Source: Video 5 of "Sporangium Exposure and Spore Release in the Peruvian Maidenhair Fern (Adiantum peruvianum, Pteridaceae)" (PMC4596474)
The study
The authors use microscopy, time-lapse and high-speed filming to examine how this fern exposes its sporangia and liberates its spores. Plants were cultivated in a tropical greenhouse; no genetic or drug treatment is used.

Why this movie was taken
It documents the motion of one sporangium losing water in air. The sporangium was removed from the leaf flap that bears it, gripped by its stalk with tweezers and adjusted vertically according to its natural orientation. The annulus is a row of 17-19 cells forming an incomplete ring around the sporangium capsule; the two halves of a split capsule are called the apical cup and the basal cup (the basal one is on the stalk side). The initial cracking of the capsule is not included. No fluorescent marker or stain is described; colours are those seen under the microscope. Single panel, real-time recording at 20 frames per second (0.05 s per frame, about 2.5 s in all). There is no scale bar; sporangia average about 310 µm long and spores about 50 µm across.

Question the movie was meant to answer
How do the annulus and the capsule move as the sporangium dries, how fast, and where are the spores during this?

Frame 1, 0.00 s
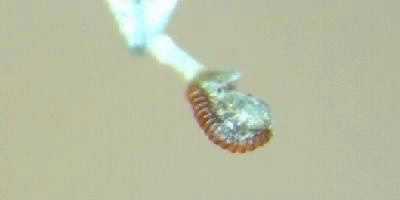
This sporangium is a water-powered catapult, already cracked and in an early stage of opening. Its spring is the annulus, the ribbed row of dead, water-filled cells that starts near the stalk and runs around the back and far end of the capsule. In fern annuli generally, each cell has thick radial and inner walls but a thin outer wall. As water evaporates through the thin wall, cohesion and adhesion put the remaining water under tension, drawing that wall inward and pulling the radial walls together at their outer ends. The outer face shortens, so the row straightens and then bends backward, storing elastic energy. When the tension becomes too great, the water cavitates and the annulus springs back, throwing the spores. The movie tests how this plays out here, how fast, and which part carries the spores.

At this moment the capsule's front is split: a gap separates the small basal cup beside the stalk from the larger apical cup. The annulus is fairly straight near the stalk but still hooks around the apical end, so much of its opening travel probably remains. The bulky, granular apical cup probably holds most of the spores, although individual spores cannot be resolved. A single frame cannot show whether the annulus is moving or already under strong tension.

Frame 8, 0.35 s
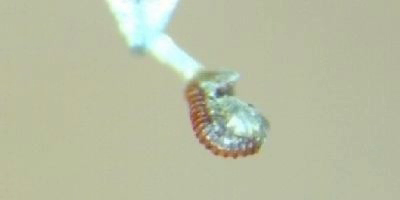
The annulus is opening steadily, so it was already being loaded by water loss. Its stalk-side stretch straightens and begins to bend backward, swinging the apical cup away from the stationary basal cup and widening the split. The apical end of the annulus travels roughly a fifth of a sporangium length in 0.35 s, or about 0.2 mm/s, scaling from the average sporangium size. Much of this swing comes from the stalk side, while the apical hook keeps most of its curl.

The smooth motion fits evaporation shrinking the water in many annulus cells, and the outer edge looks more toothed, as expected if the thin outer walls are being pulled in between the ribs. Cavitation would instead throw the cup back toward the stalk, and no such reversal occurs. The apical cup moves with the annulus as one intact body, and no spores leave, so its load is probably being carried into a cocked position.

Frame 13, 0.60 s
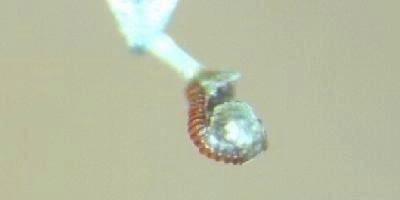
The annulus keeps winding open under water tension, and the capsule wall now yields to let it. The stalk-side stretch becomes only slightly more hollow along its outer side, an early backward bend, while the apical end turns outward too and loses its upward hook. That end travels roughly a quarter of a sporangium length in 0.25 s, about 0.3 mm/s from the average size, so loading continues at a similar or slightly higher speed.

The split deepens as the apical cup draws away from the basal cup. The cup's stalk-side edge then shifts abruptly off the inner face of the annulus between 0.55 and 0.60 s, with the cup turning about 10° in that one step and leaving a dark cleft and a rounder cup. Probably a remaining strip of thin wall tore or peeled there, freeing more of the annulus to bend; a spore mass sliding loose would be an alternative. The cup stays attached farther along the annulus, and no spores escape.

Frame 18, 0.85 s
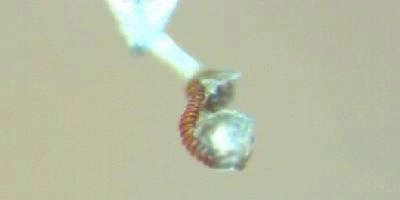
Water tension is still cocking the annulus, and its stalk-side cells now pass from a slight hollow into a definite backward bend. The middle of the annulus is still bowed outward, so the row forms a shallow S. Bending seems to be most advanced near the stalk, perhaps because the wall there is already split, while the attached cup still stiffens the rest.

The motion is faster than before: the apical end swings about a third of a sporangium length in 0.25 s, roughly 0.4 mm/s by the average size. The last two frame steps are uneven, a small one and then a larger one, but the direction never changes. With no recoil, continued water loss explains this better than cavitation.

The apical cup rotates with the annulus by about 30° and stays whole. Its retreat uncovers more dark material under the basal cup, either the shaded inner wall or some spores left behind. No spores leave either cup.

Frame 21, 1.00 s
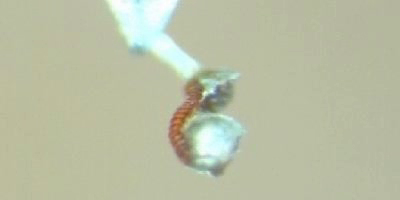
The annulus is still being cocked, and its backward bend is deepening where stalk-side cells emerge beside the basal cup. The middle of the row moves outward while the part gripping the apical cup stays bowed the opposite way, making a stronger S. This supports the earlier idea that the annulus bends first where the capsule wall no longer restrains it. Falling water pressure probably acts in both regions, with the attached cup resisting longer.

The apical end travels about a quarter of a sporangium length in 0.15 s, roughly 0.5 mm/s by the average size. The swing is uneven: little between 0.85 and 0.90 s, then much more by 0.95 s. A small yield of the capsule wall could explain this, but I see no clear tear, and uneven frame capture is possible. The direction remains backward, so this is not cavitation recoil.

The apical cup rotates intact with its annulus, carrying any spores inside. The dark material stays under the basal cup, and no spores escape.

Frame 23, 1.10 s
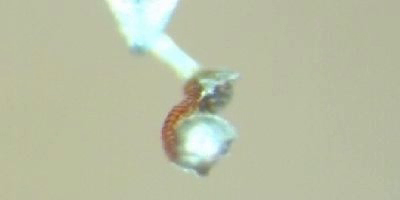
The drying annulus keeps bending backward, mainly where its stalk-side cells leave the basal cup. That free stretch now slants more sharply outward, while the stretch holding the apical cup is still bowed the original way. The cup is therefore carried mostly by bending near the stalk, which fits the idea that the attached wall resists the same water tension farther along.

The apical end swings about 0.15 sporangium length in 0.10 s, roughly 0.5 mm/s by the average size, and the cup turns just under 10°. Most of this comes after 1.05 s, the larger frame step being about three times the smaller. The stop-and-go pattern repeats without a visible tear, so uneven frame capture now seems likelier than small wall yields. Nothing recoils, so there is no sign of cavitation.

The turning cup shows a dark patch more clearly at its free edge, perhaps spores or shaded inner wall. The lumpy dark material stays under the basal cup, and no spores leave.

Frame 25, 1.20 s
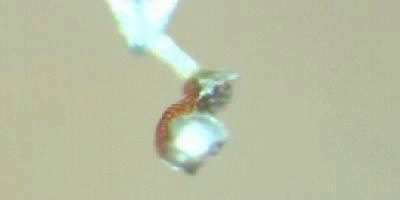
Water tension keeps bending the annulus backward near the stalk, where its cells are free of the apical cup. This free stretch now leans farther outward, almost crosswise beside the basal cup, before turning sharply down along the apical cup. The sharper shoulder supports the idea that the attached cup wall holds the rest of the row in its original curve, so pull that probably develops in both regions becomes visible bending mainly in the free one.

The apical end moves a little over a tenth of a sporangium length in 0.10 s, or roughly 0.4 mm/s by the average size, so the earlier speeding up has levelled off. More of the shift comes after 1.15 s, again with no tear. The cup mostly shifts sideways, turning only slightly, and nothing recoils as it would after cavitation.

The dark material under the basal cup stays put. Its lumps are about the size expected of 50 µm spores. In another cracked, cocked sporangium of this fern, filmed at 20,000 frames per second, the basal cup is packed with dark bodies that later come out as separate spores. These lumps are therefore probably retained spores too, though some shaded wall may be mixed in. No spores leave either cup.

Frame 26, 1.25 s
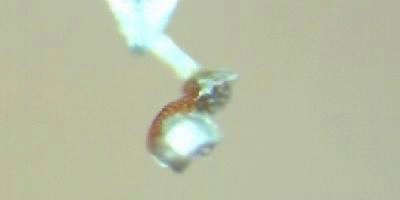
Water tension is straightening more of the annulus, not just bending it beside the basal cup. The free stretch runs longer and flatter, and the shoulder that was sharp at 1.20 s has become a gentler arch along the upper side of the apical cup. The attached cup wall therefore seems to slow the straightening there without locking the annulus in its original curve. Whether it is peeling away or just flexing is unclear, as no fresh tear shows.

The far side of the apical cup swings outward by a little over a tenth of a sporangium length in 0.05 s, roughly 0.7–0.9 mm/s by the average size. That is the fastest step in recent notes, but uneven frame capture makes one step a weak basis for claiming acceleration. The motion is still backward, so the spring is loading rather than recoiling.

The cup turns slightly and stays whole. Dark material shows at its open edge, possibly spores, and none leave.

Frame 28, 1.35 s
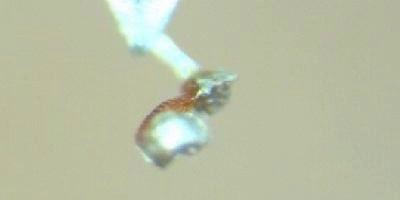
The annulus is still being cocked by water tension, and straightening now reaches farther into the stretch that holds the apical cup. The upper arch flattens into a long slope from the basal cup down the cup's back, extending the unbending begun at 1.25 s. This again suggests that the attached wall slows the annulus without locking it. The teeth on its outer edge stand out more sharply along this slope, as expected if thin outer walls are being drawn in between the ribs, although viewing angle and focus could contribute.

The apical end swings about a fifth of a sporangium length in 0.10 s, roughly 0.6 mm/s by the average size. Most of this comes after 1.30 s, so the uneven stepping continues, and the faster step at 1.25 s was not a lasting acceleration. With no recoil, there is no sign of cavitation.

The cup turns about 10° as one body. Dark material at its open edge travels with it, possibly spores, while the lumps under the basal cup stay put. No spores leave.

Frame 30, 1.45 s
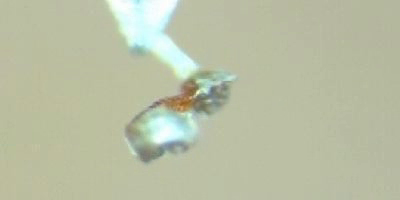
Water tension continues to cock the annulus, and the motion may now include a slight twist as well as backward bending. Beside the basal cup, the annulus shows a broader expanse of its ribbed face. Along the back of the apical cup it narrows to a thin toothed edge, as if that part were rolling away from view. Uneven release from the capsule wall could cause such a roll, though a change in viewing angle or focus as the cup swings could look similar. The row along the cup's back also straightens further, so the attached wall is still giving way gradually, without a clear tear.

The apical end swings about 0.15 sporangium length in 0.10 s, roughly 0.5 mm/s by the average size, mostly after 1.40 s. The apical cup turns another 5–10° intact, with the dark, possibly spore-bearing material at its open edge still in place. There is no recoil to suggest cavitation, and no spores leave.

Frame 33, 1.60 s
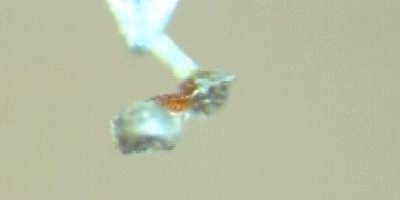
Water tension is still cocking the annulus, and the possible twist noted at 1.45 s now has more support. The thin toothed edge along the back of the apical cup shortens step by step until only a remnant shows near the basal cup, while the stalk-side stretch keeps its broad ribbed face in view. The distal annulus is probably rolling behind the cup as it bends. Uneven restraint by the attached wall could cause this, although a turn of the whole cup relative to our view would look similar, and no clear tear shows.

The apical cup swings outward by roughly a quarter of a sporangium length in 0.15 s, about 0.5 mm/s by the average size, mostly after 1.55 s. It turns about 10° and exposes a broader band of dark, lumpy material along its open edge. This fits spores seated in the mouth, though shaded or torn wall remains possible. The motion stays backward, without cavitation recoil, and no spores leave.

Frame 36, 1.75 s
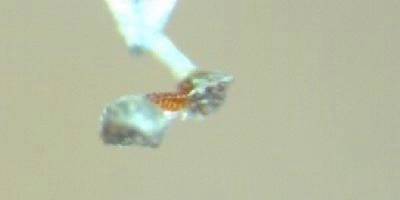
Water tension keeps cocking the annulus, and the apical cup's path now curves clearly upward as well as outward. A row bending backward around its stalk-side end would carry its load along just such an arc. The annulus's outer edge now runs almost level from the basal cup to the apical cup, and the last toothed remnant along the cup's back is gone by 1.70 s. More of its ribbed face shows between the cups, consistent with the roll behind the cup suggested at 1.60 s, although a turn of the whole cup still fits.

The cup swings roughly 0.15–0.2 sporangium length in 0.15 s, about 0.3–0.4 mm/s by the average size. Most of this comes between 1.65 and 1.70 s, but the large and small frame steps keep alternating as before, so averaged over several frames the loading speed has not clearly changed.

As the cups separate, a pale scrap below the annulus becomes clearer, probably torn thin wall. The dark, possibly spore-bearing material stays in the turning cup's mouth. Nothing recoils as after cavitation, and no spores leave.

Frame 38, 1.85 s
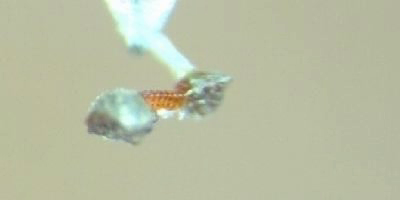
Water tension is still cocking the annulus, with no sign that the loading has stalled. The stretch between the cups loses its remaining slope and now runs straight and almost level, with a few more ribbed cells showing beside the apical cup. Those cells are probably being uncovered as the cup rolls and tilts away, although slight peeling of the attached wall is possible.

The apical cup travels a little under a fifth of a sporangium length in 0.10 s, roughly 0.5–0.6 mm/s by the average size. Both frame steps contribute, the first more.

The cup turns about 10–15°, its outer side rising, and its stalk-side rim draws clear of the pale scrap, probably torn thin wall. The dark, possibly spore-bearing material tilts with the mouth without shifting relative to it, so any spores there are riding with the cup. Nothing recoils as after cavitation, and no spores leave either cup.

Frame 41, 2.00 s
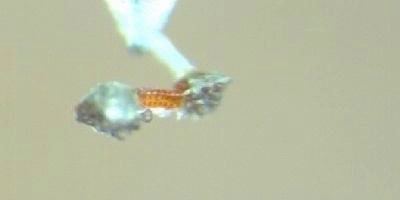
Water tension is still cocking the annulus, and the stretch between the cups now lies about level, its last downward tilt toward the apical cup gone. Another cell or so of its ribbed face shows beside that cup, again from rolling, slight peeling of the wall, or both.

The apical cup moves outward and upward by a little under a fifth of a sporangium length in 0.15 s, about 0.3–0.4 mm/s by the average size. The first two steps are equal and the last is about half as large, but with such uneven stepping earlier, this need not mean the spring is nearing its limit.

A small ring-shaped body emerges at the cup's stalk-side rim, already a bump at 1.85 s and distinct by 1.90 s. It is roughly spore-sized, but its pale centre, and the thin bridge that seems to tie it to the moving cup, make a torn wall cell or curled scrap of wall more likely. The dark, possibly spore-bearing material stays in the cup's mouth. Nothing recoils, and no spores are seen leaving.

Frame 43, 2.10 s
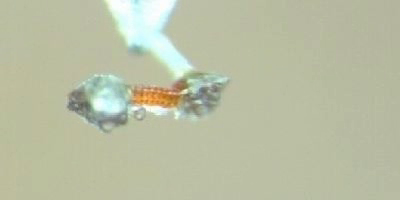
Water tension is still cocking the annulus, and the apical cup keeps moving outward and upward, by roughly 0.15–0.2 sporangium length in 0.10 s, about 0.5 mm/s by the average size. The first frame step is nearly twice the second, so the small step just before 2.00 s did not mark a stall. The stretch between the cups now begins to rise toward the apical cup, by a few degrees at most. About one more ribbed cell shows there, with a thin pale margin at the junction, so slight peeling of the wall remains possible alongside rolling.

The ring-shaped body lags behind the cup, so it is probably tied mainly to the wall strip under the annulus rather than to the cup's rim, as I had suggested. A similar pale-centred loop comes into view on the cup's lower edge, which favours torn, emptied wall cells or curled wall over spores.

The dark, possibly spore-bearing material stays in the cup's mouth. With no recoil, cavitation has not visibly occurred, and no spores leave.

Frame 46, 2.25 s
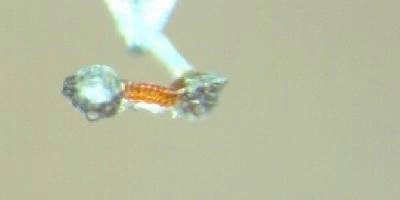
Water tension is still cocking the annulus, and the motion is now unusually even. The apical cup moves outward and upward by roughly 0.15–0.2 sporangium length in 0.15 s, about 0.3–0.4 mm/s by the average size, with similar rises in all three frame steps. The free stretch slopes more steeply up toward the cup and shows about one more ribbed cell.

The ring-shaped body disappears from below the annulus between 2.10 and 2.15 s, leaving a small flattened loop against the pale wall strip. Probably its thin tie to the departing cup gave way and a torn wall scrap folded back, although a small particle falling away between frames cannot be excluded.

The cup's rounded outer wall now faces us more, narrowing the view of its dark, possibly spore-bearing mouth. A pale, toothed fringe emerges at its stalk-side edge, either torn wall cells or distal annulus brought into view by the roll. Nothing recoils as after cavitation, and no recognizable spores are seen leaving.

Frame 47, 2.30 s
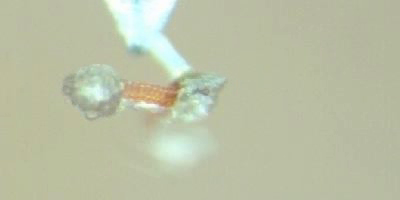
The catapult has almost certainly fired. Water in the annulus cells probably cavitated, releasing the inward pull on their thin outer walls so the stored bend could spring back. The image is about an equal mix of two moments. The apical cup and straight annulus still show in their cocked position at roughly half strength, and beneath the basal cup and annulus lie a blurred pale body and a reddish smear. The smear is probably the recoiling annulus and the pale body its apical cup, swung back toward the stalk and still moving, although a cloud of ejected spores could contribute.

If the pale body is the cup, it covered about a sporangium length in at most about 0.05 s, at least about 6 mm/s and at least ten times faster than loading. That is only a floor: published estimates put the launch in this species at about 0.01 ms [PMC4959704].

The basal cup already shows clean pale wall once the share of the cocked moment is allowed for, with one small two-lobed dark body left. Its other lumps have therefore gone, most likely as spores jolted out, and the pale apical cup is probably empty too. No individual spores are resolved in flight.

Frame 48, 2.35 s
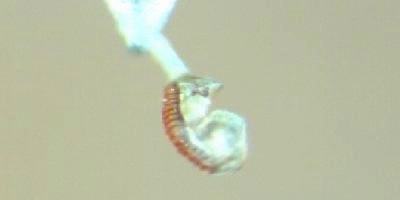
The catapult has discharged: the annulus has sprung back into a C, bringing the apical cup round to face the basal cup again, though the capsule stays open. This confirms the recoil inferred at 2.30 s, with cavitation the likely trigger, although no gas bubbles can be resolved in the annulus cells.

The apical cup is now a pale, hollow, see-through shell. The granular bulk it carried through loading is gone, so its spores were almost certainly thrown between 2.25 and 2.35 s, probably before the blurred moment at 2.30 s ended, too fast to be caught individually. The basal cup is clean pale wall where the lumps were, so these were very probably spores as well. In another sporangium of this fern filmed at 20,000 frames per second, spores leave the apical cup first and then tumble out of the basal cup. One small dark body remains here, a spore or a wall scrap.

If the blur at 2.30 s was the cup, it has since moved about another half of a sporangium length and is now sharp, so it is moving far more slowly. That fits a fast partial recoil followed by slower closure: another sporangium of this fern, filmed at 1,000 frames per second, snaps partway within a couple of frames and then takes a few tenths of a second to curl in. Water seeping through the annulus walls is the usual explanation.

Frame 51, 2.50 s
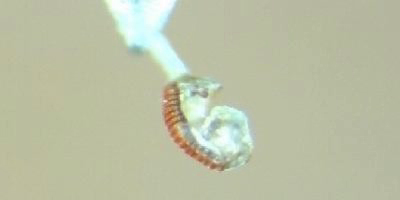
The annulus is still closing, but slowly, now that its fast recoil is spent. Its apical end curls a little farther toward the capsule's open front, carrying the empty apical cup outward and slightly upward opposite the basal cup. The cup moves a little under a tenth of a sporangium length while turning about 8°, about 0.15–0.2 mm/s by the average size, with most of this before 2.45 s.

This fits the slow second phase of recoil seen in other sporangia of this fern, in which water moving through the annulus walls probably damps the remaining elastic return. Delayed cavitation in a few cells could add to it. The steps shrink steadily, the last being about a third of the first, so closure is fading but has not quite stopped, with the capsule still gaping.

The apical cup remains a hollow shell, and the dark, two-lobed body in the basal cup stays put: a retained spore or wall scrap. No more spores are seen leaving.

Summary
The sporangium works as a catapult powered by water loss. As the dead annulus cells dry, tension in their remaining water probably draws in the thin outer walls, so the row straightens and bends backward, storing elastic energy. From 0.00 to 2.25 s, the annulus swung the apical cup away from the nearly stationary basal cup in a wide outward, then upward arc, turning it through roughly 190°. At 0.55–0.60 s, the cup's stalk-side edge shifted off the annulus, probably as wall tore. Bending began near the stalk, forming an S by 1.00 s, and then spread along the stretch restrained by the cup. The free annulus was almost level by 1.85–2.00 s and clearly sloped up toward the cup by 2.15 s. At 2.30 s it recoiled, probably through cavitation, and by 2.35 s it was again a C holding an empty, see-through apical cup, with the basal cup emptied too. Slow further closure was fading but not quite finished at 2.50 s, with the capsule still gaping.

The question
The movie answers this partly. Opening is clear from 0.00 to 2.25 s: the annulus reverses its curve and carries its apical end at about 0.2–0.6 mm/s, scaled from the average sporangium size. The centre of the cup speeds up from about 0.1 mm/s to about 0.35 mm/s between 0.6 and 1.0 s, just after the wall gives way, and then holds that average until firing. The jerky single steps in this phase fall into sizes of about 1:2:3, which points to uneven frame sampling rather than a stuttering spring. Recoil to the C takes at most about 0.05–0.10 s (2.25–2.35 s); the blur at 2.30 s suggests at least about 6 mm/s, only a lower limit at 20 frames per second. Published work puts the launch in this species at about 0.01 ms [PMC4959704]. Spores probably ride in the apical cup, which is bulky until 2.25 s and hollow at 2.35 s, and also sit as dark lumps in the basal cup. Individual spores in flight, their launch speed and the cavitation itself are not resolved.

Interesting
The annulus bends first near the stalk and seems to roll behind the apical cup (1.45–1.75 s). The attached wall may restrain it unevenly, making the throw three-dimensional. The bending sequence is fairly certain; the roll is less so, because the whole cup may turn. Filming from two sides and cutting the lateral wall before drying would test this.

The basal cup's dark lumps are gone in the same frame that catches the recoil, leaving one small two-lobed body. Another sporangium of this fern, filmed at 20,000 frames per second, has a basal cup packed with spores that tumble out just after the apical cup has thrown its own. So the basal lumps here were very probably spores shaken out by the recoil, a second, slower load. I am fairly sure they were spores, less sure what ejects them: a jolt through the stalk, or neighbouring spores pushing. Spore counts in both cups before and after firing, with close-up high-speed views, would tell.

After firing, the annulus creeps slightly further with the capsule still open. Another sporangium of this fern, filmed at 1,000 frames per second, keeps curling for a few tenths of a second, so this recording may simply stop before closure ends. Water moving through the walls probably damps the return, while some uncavitated cells or deformed walls may hold the remaining gap. The creep is visible; its cause is a guess. Longer recordings with bubble imaging, followed by rewetting, could separate these.

